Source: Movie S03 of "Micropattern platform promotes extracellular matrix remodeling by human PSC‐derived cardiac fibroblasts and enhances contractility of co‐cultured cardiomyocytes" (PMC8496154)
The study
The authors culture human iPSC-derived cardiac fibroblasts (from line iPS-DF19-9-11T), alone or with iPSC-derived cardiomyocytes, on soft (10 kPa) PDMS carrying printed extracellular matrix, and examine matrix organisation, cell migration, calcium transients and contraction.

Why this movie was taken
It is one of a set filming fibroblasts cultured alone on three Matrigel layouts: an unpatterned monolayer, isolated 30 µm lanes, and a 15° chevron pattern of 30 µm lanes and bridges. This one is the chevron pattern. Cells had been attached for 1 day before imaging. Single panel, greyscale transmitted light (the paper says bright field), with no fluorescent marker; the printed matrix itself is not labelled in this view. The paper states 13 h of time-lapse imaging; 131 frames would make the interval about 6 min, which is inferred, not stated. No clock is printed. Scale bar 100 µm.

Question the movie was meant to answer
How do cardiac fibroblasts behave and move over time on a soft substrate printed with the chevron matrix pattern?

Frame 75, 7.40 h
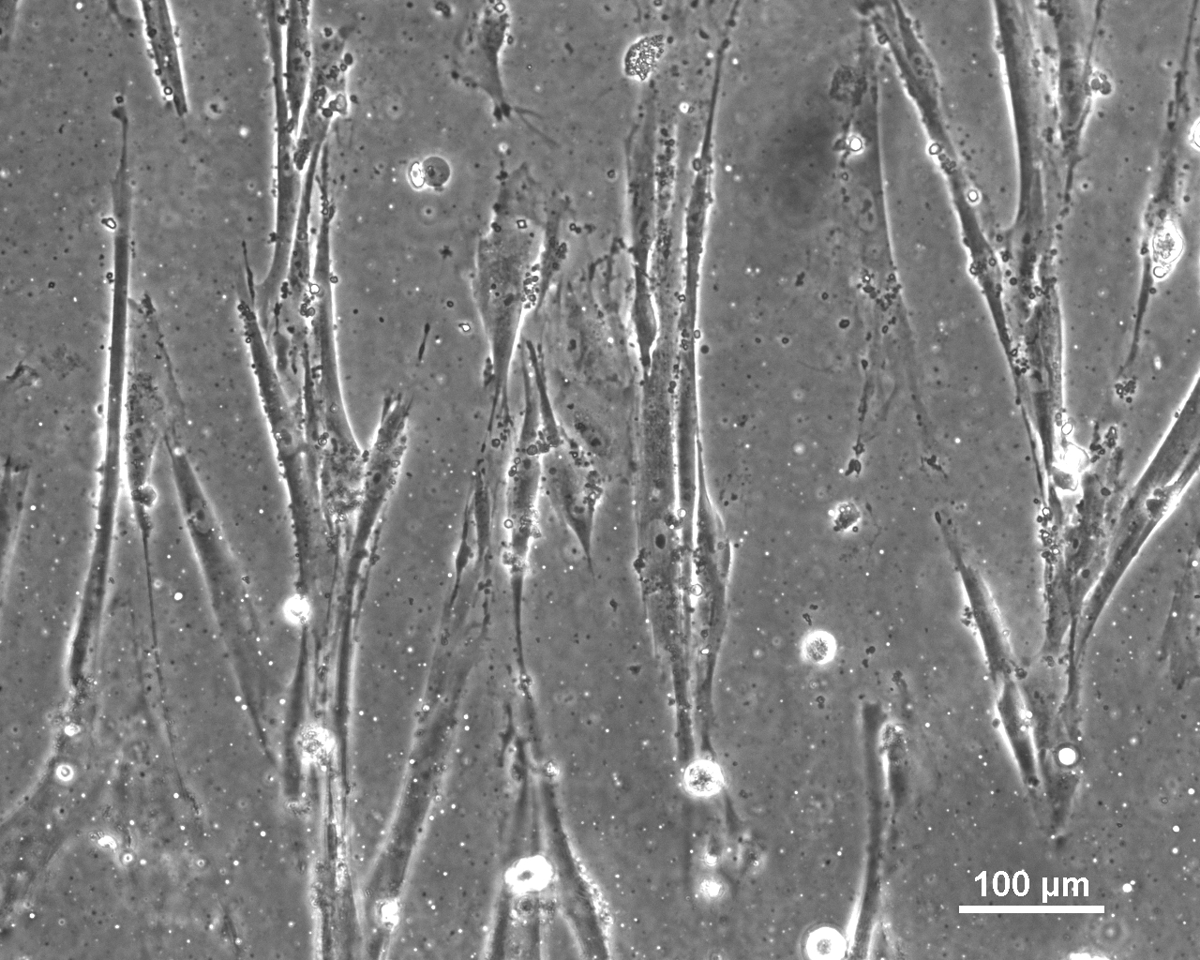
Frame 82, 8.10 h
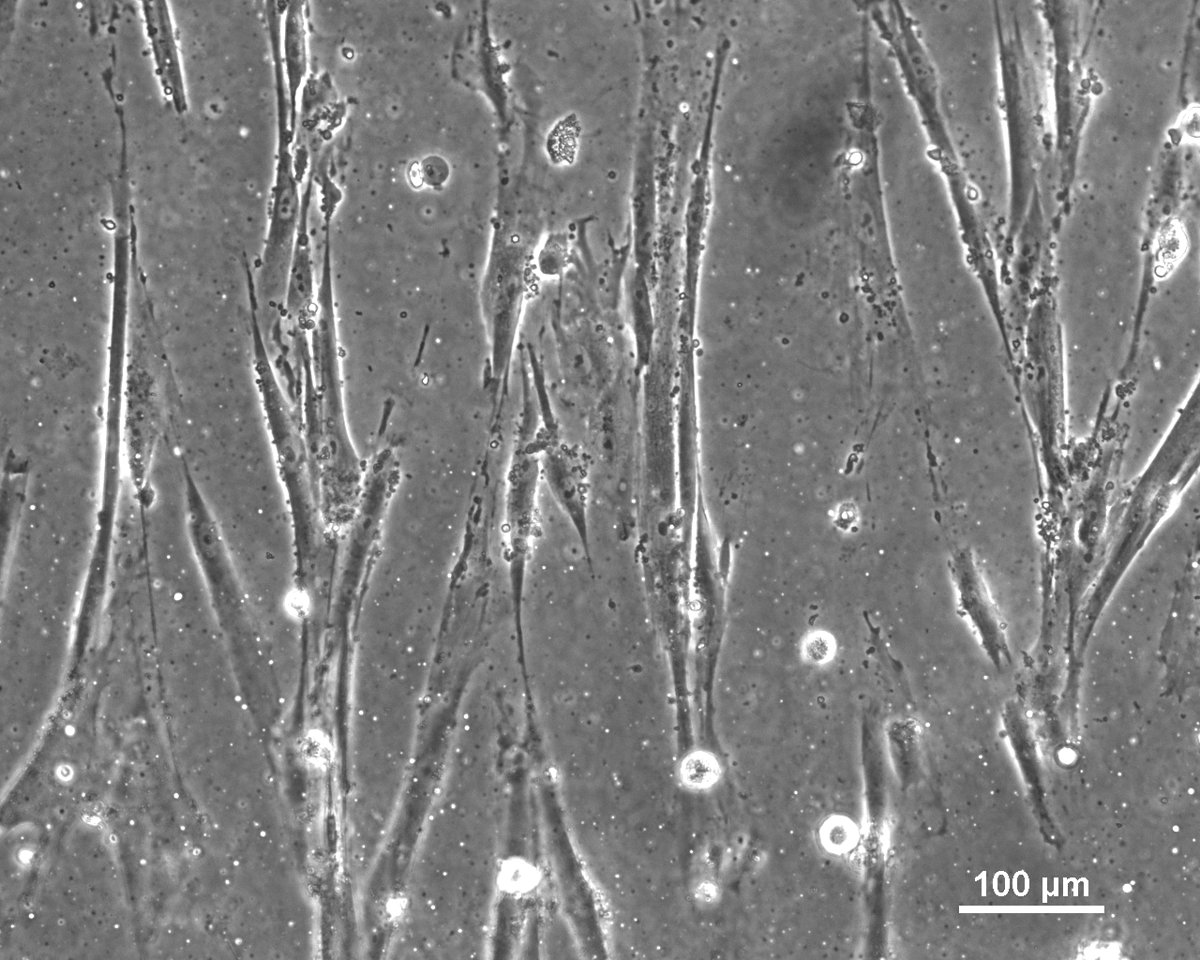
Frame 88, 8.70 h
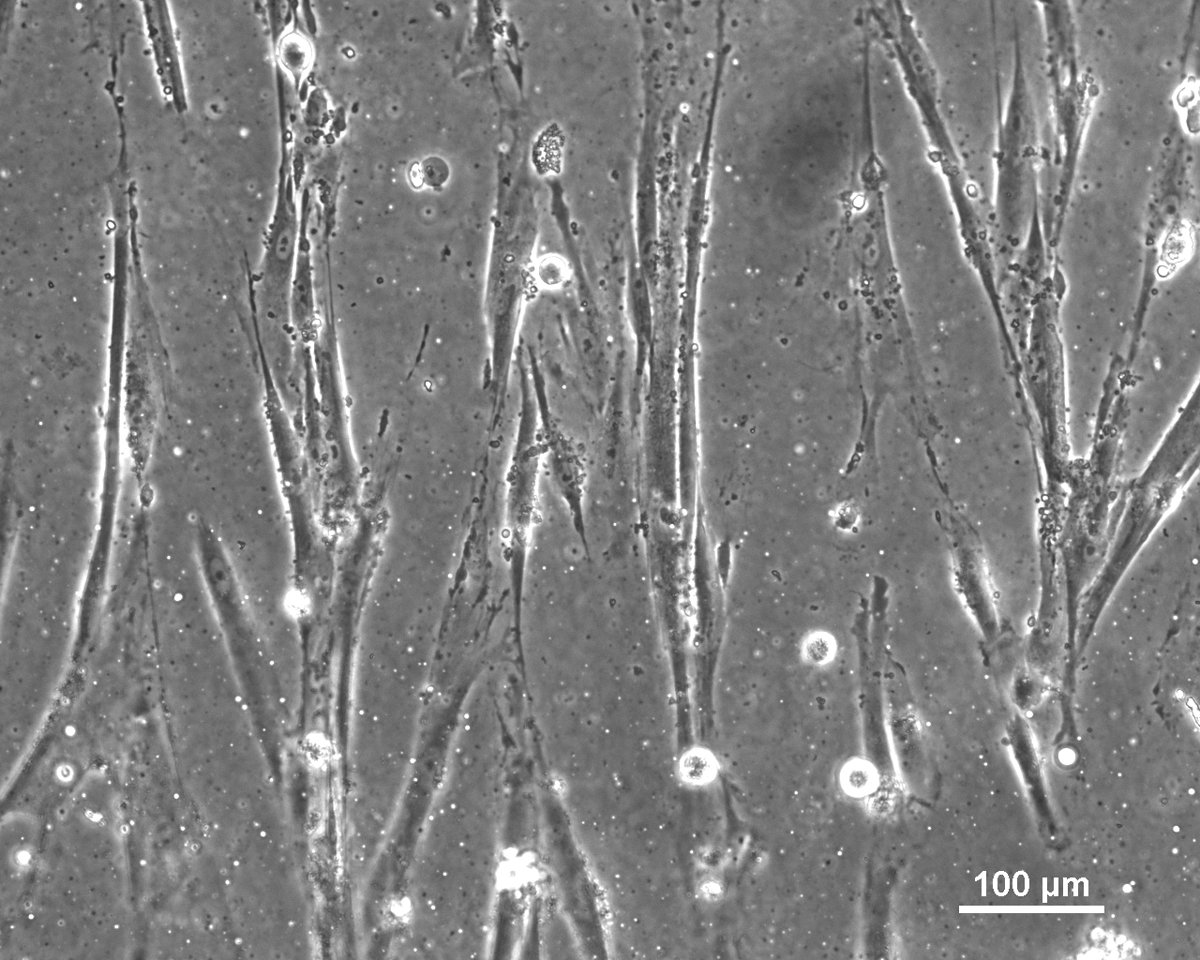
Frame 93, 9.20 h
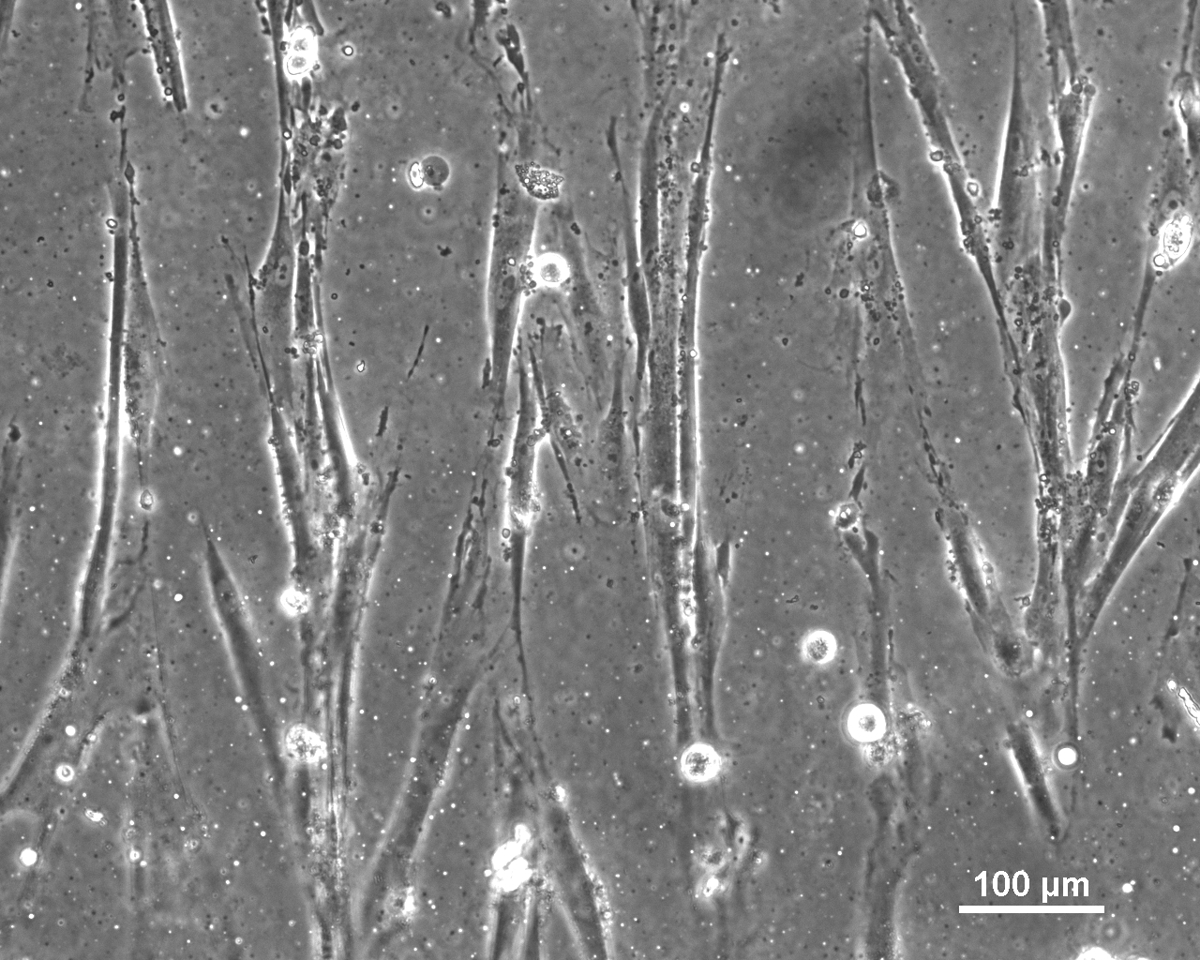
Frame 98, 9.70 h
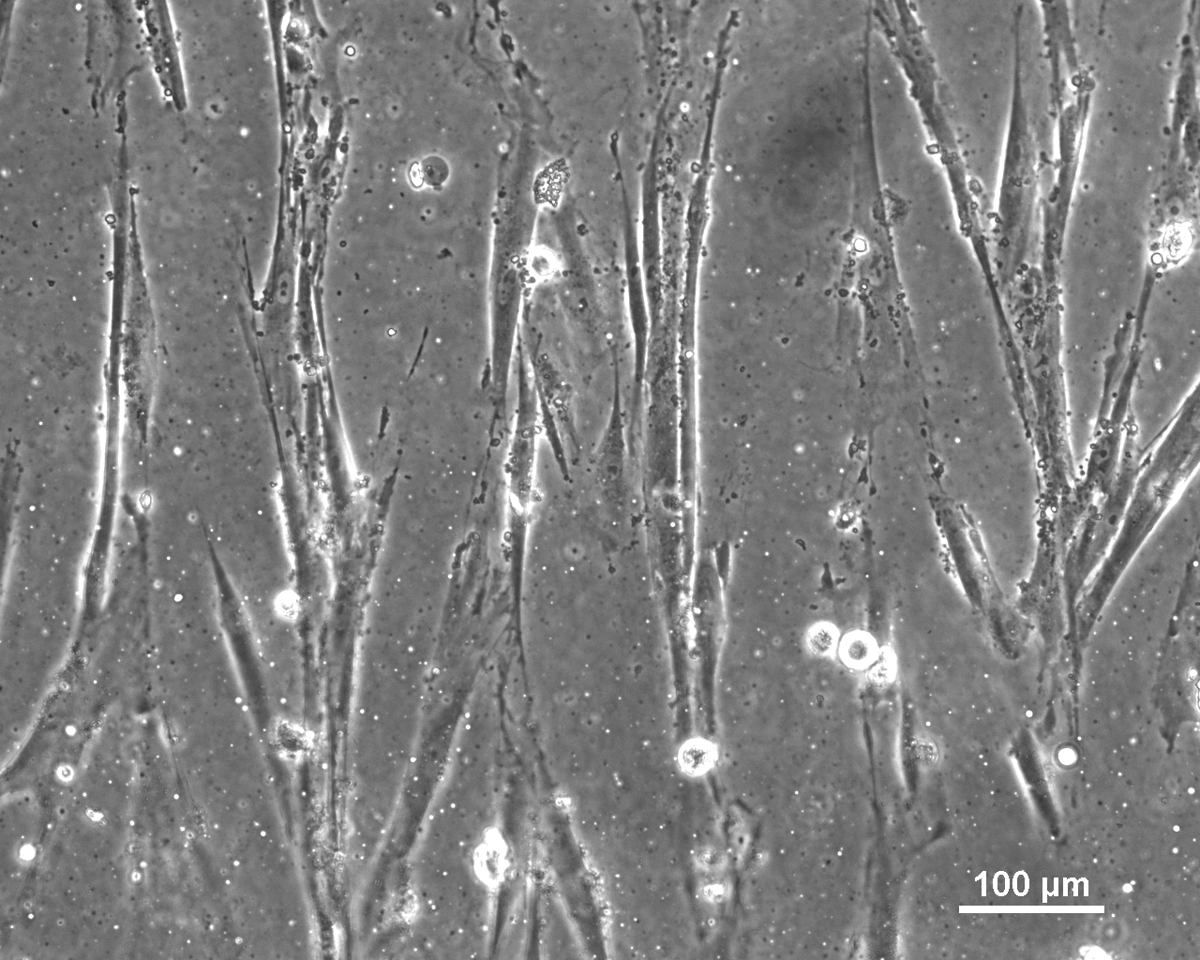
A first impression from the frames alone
A compact, unspread body crosses between bundles where spread fibroblasts mostly fail. Seen: from about 0.6 to 7.4 h this granular oval stays near the top of the central bundle. It then moves across the gap by about 8.5 h and sits beside the rounded cell at the central junction, staying close through that cell's division. By eye the crossing is several tens of micrometres. Loose spheres in the gap stay put meanwhile, which argues against bulk flow. Inference: it may be an amoeboid or weakly adherent cell whose movement does not need the printed matrix, a second cell type in the differentiation, or a passenger on a lamella too thin to see. The notes treat it only as a drifting body.

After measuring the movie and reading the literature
A stiff drifting body, probably debris
One granular body that crosses the gap between fibroblast bundles keeps the same granule pattern for 13 hours while it is turned and moved, so it is more likely a dead fragment carried by cells or drift than a crawling cell, although no viability or identity test exists.

Not testable here: whether the body is alive, what it is, and what force moves it. The conclusion concerns one body in one movie.

The crossing is real. From frame 74 to 82 the body moves 83 µm almost straight, with main steps of 10-17 µm per frame, several times the paper's fibroblast speed. The first reader missed a larger, slowing run of 160 µm in frames 1-5.

Its stiffness is the main clue. With the outline masked out, the interior granules match frame 82 at the tracked rotation better than at any wrong rotation in 126 of 131 frames, median 0.76 against 0.39. Four of four living controls lost their pattern within about 4 to 20 frames. The whole-body match is above every mirror control in 113 of 131 frames, and low in 14 that include narrow views and overlap by cells. In three episodes the body looks narrow and then returns with the same granules, which I read as tipping. A crawling amoeboid cell fits this poorly. It does not prove death: a still granular oval in S01 also keeps its pattern.

The evidence on propulsion is mixed. The leading side differs between the early run (328 degrees in the body frame) and the crossing (209), which argues against one fixed front. But within each run the direction is steady in the body frame, and in frames 4-8 the path curves as the body turns. That favours a glider, so I lowered my confidence; my earlier pooled direction statistic is withdrawn.

For the mover, a small oval drifted the same way in frames 1-9, so drift is likely there. In the crossing, about 250 specks, the oval and the dark sphere were still, which speaks against field-wide flow but not against flow on a loose body. Cell contacts are seen as it leaves, as it arrives, and again at frames 88-91, three in all, not scored blind. No contact is visible in mid-gap. Carriage by cells is therefore inference, compatible in speed with beads on fibroblast lamellipodia.

Nothing like it was seen in 0 of 3 other movies, two of them only sampled at four frames. The paper neither mentions nor evidently tracks it, and Figure S2 does not identify it. A passive fragment is most likely, about 80%, and of little interest beyond leaving such bodies out of cell tracks.

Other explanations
Shape-stable gliding (keratocyte-like) cell, about 9%. For: half-moon shape, steady leading side within a run, path turning with the body in frames 4-8; keratocytes hold shape. Against: leading side differs by about 119 degrees between runs, no visible lamellipodium, granules fixed for 13 h, six hours without net travel.
Amoeboid cell or leukocyte, about 4%. For: fast. Against: fixed granules, no pseudopod seen.
Flow or convection for the crossing, about 7%. For: real candidate in frames 1-9, when the oval moved the same way. Against: specks, oval and sphere are still in frames 74-82, though stuck objects cannot exclude flow on a loose one.
Swap between two objects: very unlikely, granules match between frames 1 and 82 (0.78 interior against 0.44 wrong rotation).
Stage drift: excluded for the crossing; quiet regions moved <2 µm per frame (the one region with larger shifts held moving cells).

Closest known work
Nearest opened: PMC5299216, 1 µm beads placed on 3T3 fibroblast lamellipodia are carried rearward at 46.6 ± 23.3 nm/s. Same: passive object on fibroblasts, comparable speed. Differs: here a body of tens of µm, contact incidental and force unmeasured. PMC3086868 (opened): half-moon keratocytes hold their shape; same outline, but self-propelled. PMC4619082 and PMC11390485: abstracts only. Left as new: nothing beyond one anecdotal passive crossing.

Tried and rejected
First texture trackers slid onto the bundle; replaced by 31 hand-seeded positions with refinement and rotation matching. An off-centre template from frame 10 gave weak scores, 0.39-0.68. The S02 clump control was uninformative (0.54-0.59). The earlier pooled direction test (36 steps >5 µm, R 0.10, Rayleigh p 0.69) is withdrawn as evidence against self-propulsion: it mixes small rocking and tracking-error steps, and the two main runs taken separately are steady. Contrast stretch found no lamella under the body in mid-gap.

